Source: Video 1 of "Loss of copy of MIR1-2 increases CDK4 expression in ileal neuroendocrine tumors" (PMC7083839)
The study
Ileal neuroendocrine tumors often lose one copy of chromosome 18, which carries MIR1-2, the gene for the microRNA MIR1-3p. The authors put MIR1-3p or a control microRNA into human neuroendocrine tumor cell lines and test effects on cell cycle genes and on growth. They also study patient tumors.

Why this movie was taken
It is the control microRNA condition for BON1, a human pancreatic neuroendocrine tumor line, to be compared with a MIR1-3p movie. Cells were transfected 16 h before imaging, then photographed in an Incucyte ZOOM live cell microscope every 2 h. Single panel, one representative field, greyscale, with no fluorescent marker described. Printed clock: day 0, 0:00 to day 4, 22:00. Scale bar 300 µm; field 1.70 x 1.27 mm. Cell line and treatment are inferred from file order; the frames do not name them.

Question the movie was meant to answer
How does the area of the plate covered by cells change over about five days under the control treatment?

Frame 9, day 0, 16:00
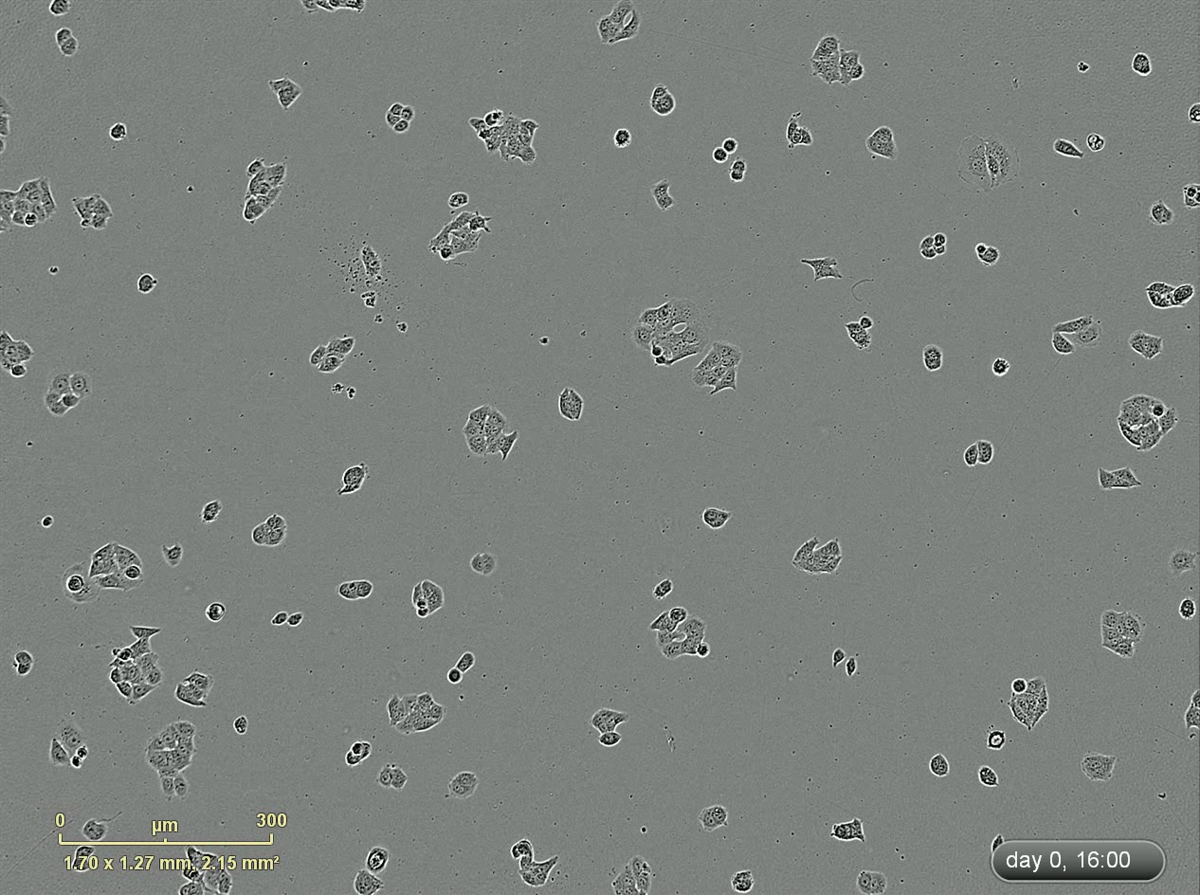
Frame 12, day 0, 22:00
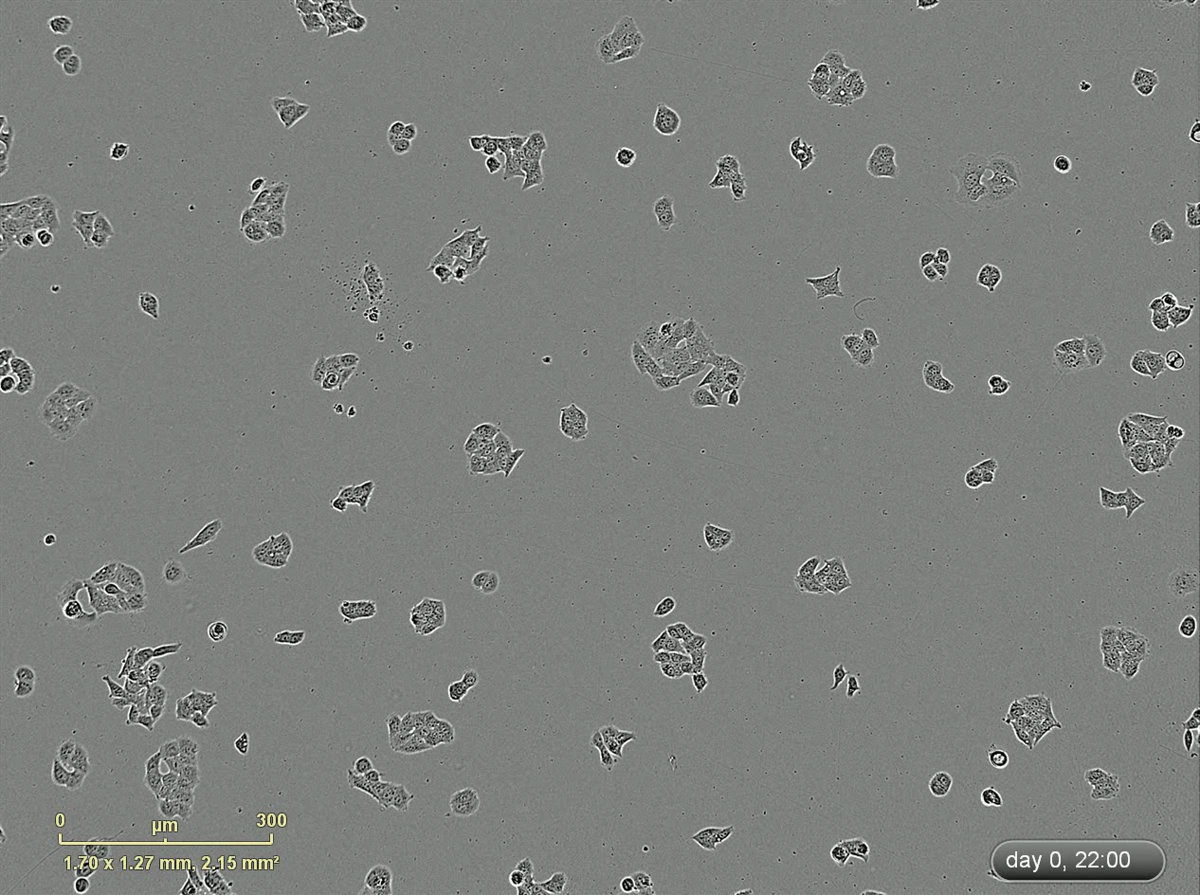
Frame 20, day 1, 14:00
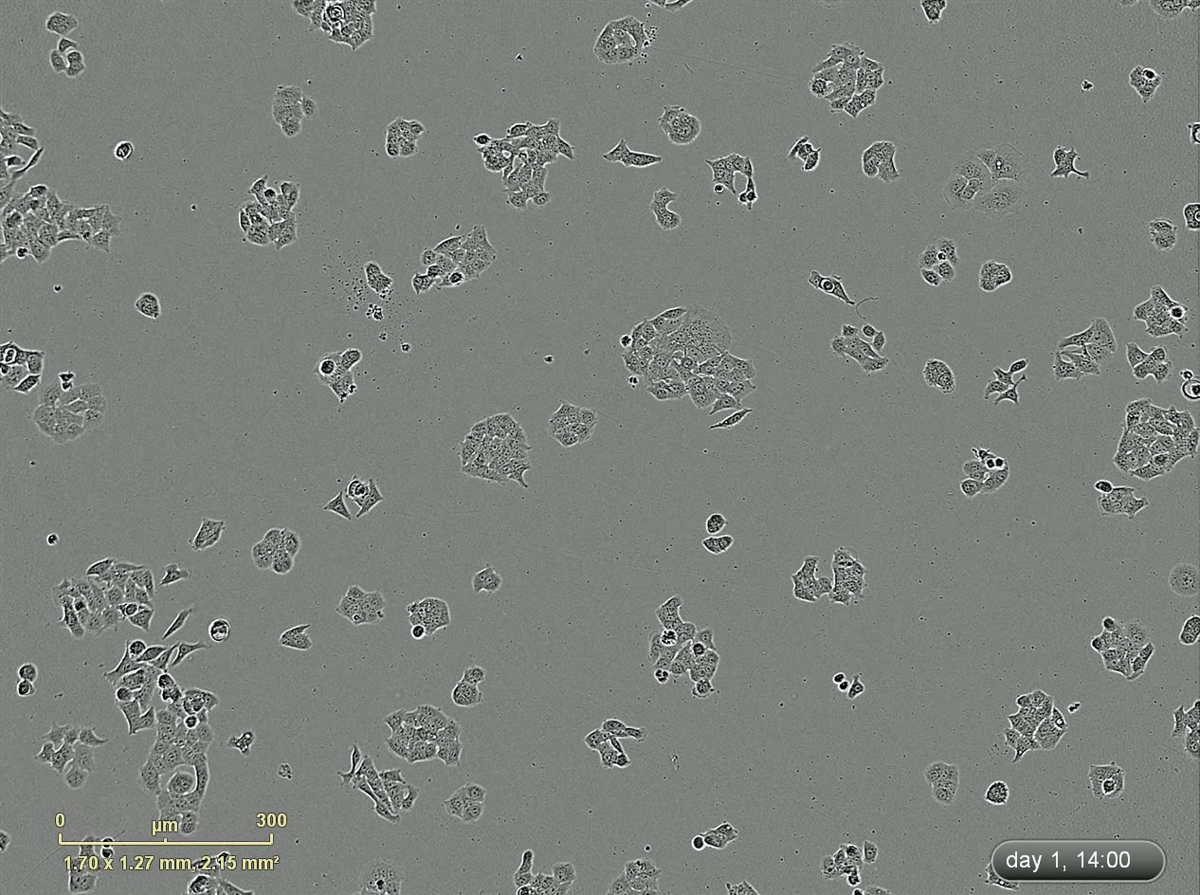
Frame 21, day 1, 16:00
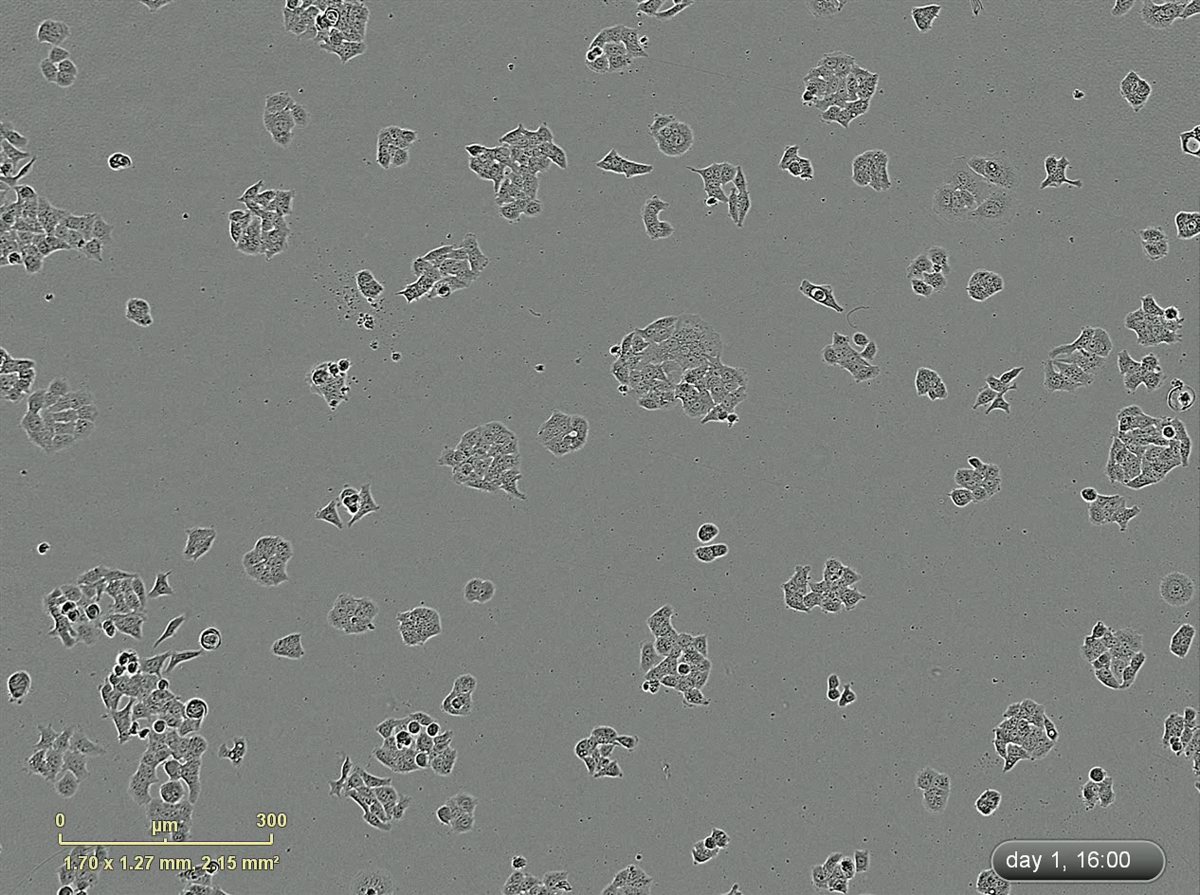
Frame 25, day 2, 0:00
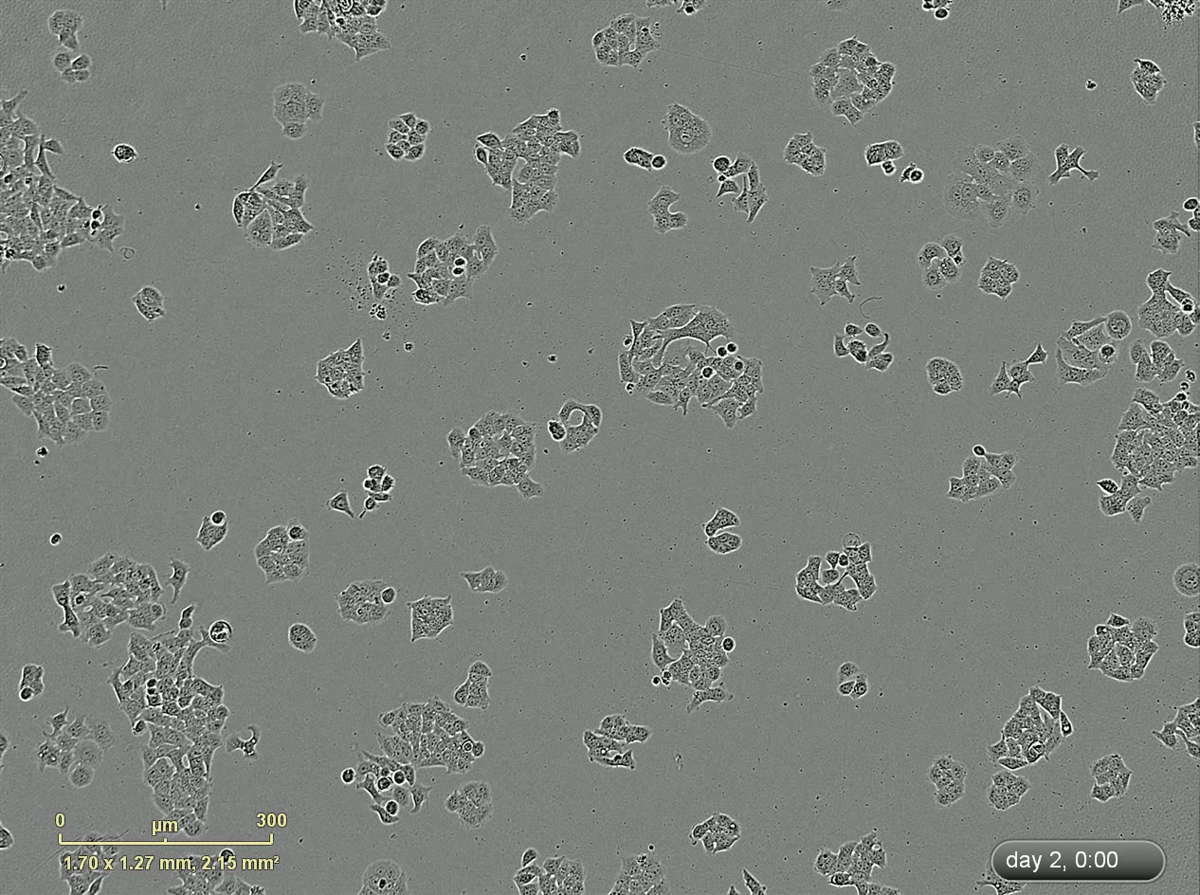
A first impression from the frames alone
A cell stays round for more than two days with an internal crescent, then becomes angular and vesicle-filled. The close-ups show a smooth round cell from about frame 4 to frame 32, with a clear inner ring or crescent by frames 22 to 29, which loses its round outline by frame 34. Ordinary mitosis in this culture resolves in about 2 to 4 h. A round cell inside a larger one, with a crescent at the host's edge, is the known appearance of cell-in-cell structures such as entosis, and late breakdown of the inner cell could leave vesicles. A large vacuole or a prolonged arrest followed by slippage remain possible. The persistence is clear, the mechanism is inference.

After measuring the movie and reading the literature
A tumour cell stayed round, then re-spread
In a control-treated tumour culture one cell stayed round for about 58 hours with a shifting clear space inside, then flattened again without any division seen and ended up carrying one bubble with a dark centre; whether that is a large vacuole or a swallowed cell cannot be told from this film.

The movie has no label for nucleus, membrane or lysosome, so the test that would decide between a large vacuole and a swallowed cell cannot be run. What follows concerns one cell.

The observation is sound. With the stage jumps corrected, one object in the lower left of the control BON1 field can be followed through frames 1-60. It begins angular, is round from frame 4 to frame 32, loses its outline at frame 33 and is angular and vesicle-filled at frame 34: 56-60 h round. For the first day nothing else lies within 53 um. A bright space inside shifts and changes shape. In 16 of 21 frames from 9 to 29 it fills more of the interior than in any of 8 dark-round comparison cells. It is not constant: 5 of those 21 frames do not exceed that range. Area rose from 393 to 508 px by frame 20, but the diameter fits are unreliable and I draw nothing from them.

Prolonged mitotic arrest is unlikely rather than excluded. The darkest interior values overlap with a known mitosis, and the comparison cells are few.

After the reader's window the cell flattens, and from frame 44 shows one bright compartment with a dark centre, present to frame 60; no division is seen. That looks like a swallowed corpse. In MCF7 and A431 monolayers, entotic hosts round up and flatten again with debris visible for over 24 h (PMC5624876). But the earlier stages there last about 14 h, not 58, no cell is seen to enter here, and the cell was not double-sized at the start.

A check weakened the corpse reading. A template of the late compartment found one other case in this movie: cell A, which starts with two bright vacuoles, shows a dark-centred ring, balloons and disappears leaving debris by frame 17. No second cell is visible there. Cells with fusing lucent vacuoles that round and rupture are known from drug-treated glioblastoma, where vacuoles can also dissipate (PMC3118192). I therefore put fluid vacuolation at 45% and engulfed content at 35%, too close to decide.

The full sequence was found in 1 cell here and in none of the 3 other movies; the template hits viewed there were debris or blemishes, and the template can miss cases. Counts of long-lived round objects differ between movies but are confounded, so I claim no effect of MIR1-3p.

The paper uses the movies for confluence alone. What is left as new is only the long round phase in this cell line, once.

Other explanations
(1) Cell-in-cell (entosis) or corpse engulfed before frame 1, about 35%. For: hosts in MCF7/A431 monolayers round up, then flatten with debris visible for over 24 h; cells were reverse transfected, so probably in suspension 16 h earlier (link is inference). Against: no entry filmed; not double-sized; no discrete compartment in frames 34-42; round phase far longer than published stages I-IV (about 14 h) or degradation (almost 10 h); the dark centre is not specific, see cell A. (2) Damaged or weakly attached cell that recovers, about 13%. For: transfection stress. Against: lumen and late vacuole. (3) Prolonged mitotic arrest with slippage, about 5%. For: long round phase, no division; and its darkest interior value (-43 to -57) overlaps that of a known mitosis (-50 to -54), so darkness does not separate them. Against: bright lumen in 16 of 21 frames, above all 8 dark-round cells (small sample, mitosis in those 8 not verified). (4) Different cells at one place, about 2%; see identity above.

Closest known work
PMC5624876 (opened, passages), nearest: entosis in A431/MCF7 monolayers, hourly images for 80 h of 13 hosts. Same: rounding, re-flattening, lasting remnant. Differs: cell line; internalisation was verified; shorter early stages; 4 of 13 inner cells left. PMC10787830 (opened): entosis after RND3 silencing, degradation almost 10 h, labelled. PMC7822940 (opened): pH of entotic vacuoles. PMC3118192 (opened): drug-induced fusing lucent vacuoles, rounding and rupture in glioblastoma; at a low dose of a related compound vacuoles dissipated by 24 h. Same: resembles cell A, and vacuolation can reverse. Differs: drug, cell type. Left as new: the line and the length of the round phase, in one cell. No BON1 report of either was returned (titles and openings only).

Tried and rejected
Halo-edge fit contaminated by neighbours after frame 24. Ring fit clipped at its lower bound, and unstable when freed: the earlier claim of growth from 20 to 25-27 um is withdrawn, as is the rho of 0.63 for diameter. Dark-round detector: strict version gave only one-frame tracks; loose version gives 90-94% of segments at 1-2 frames but fragments tracks, and breaks the focal cell itself into 8-9 frame pieces. The earlier statement that mitotic cells are simply darker is withdrawn (minimum values overlap). Earlier preference for a swallowed cell is withdrawn, because cell A also gives a dark-centred ring. Persistent-round counts of 20 frames or more: 5 control BON1, 20 MIR1-3p BON1, 14 control QGP1, 12 MIR1-3p QGP1; they include small colonies, and crowding ends tracks earlier in the control, so no treatment effect is claimed.

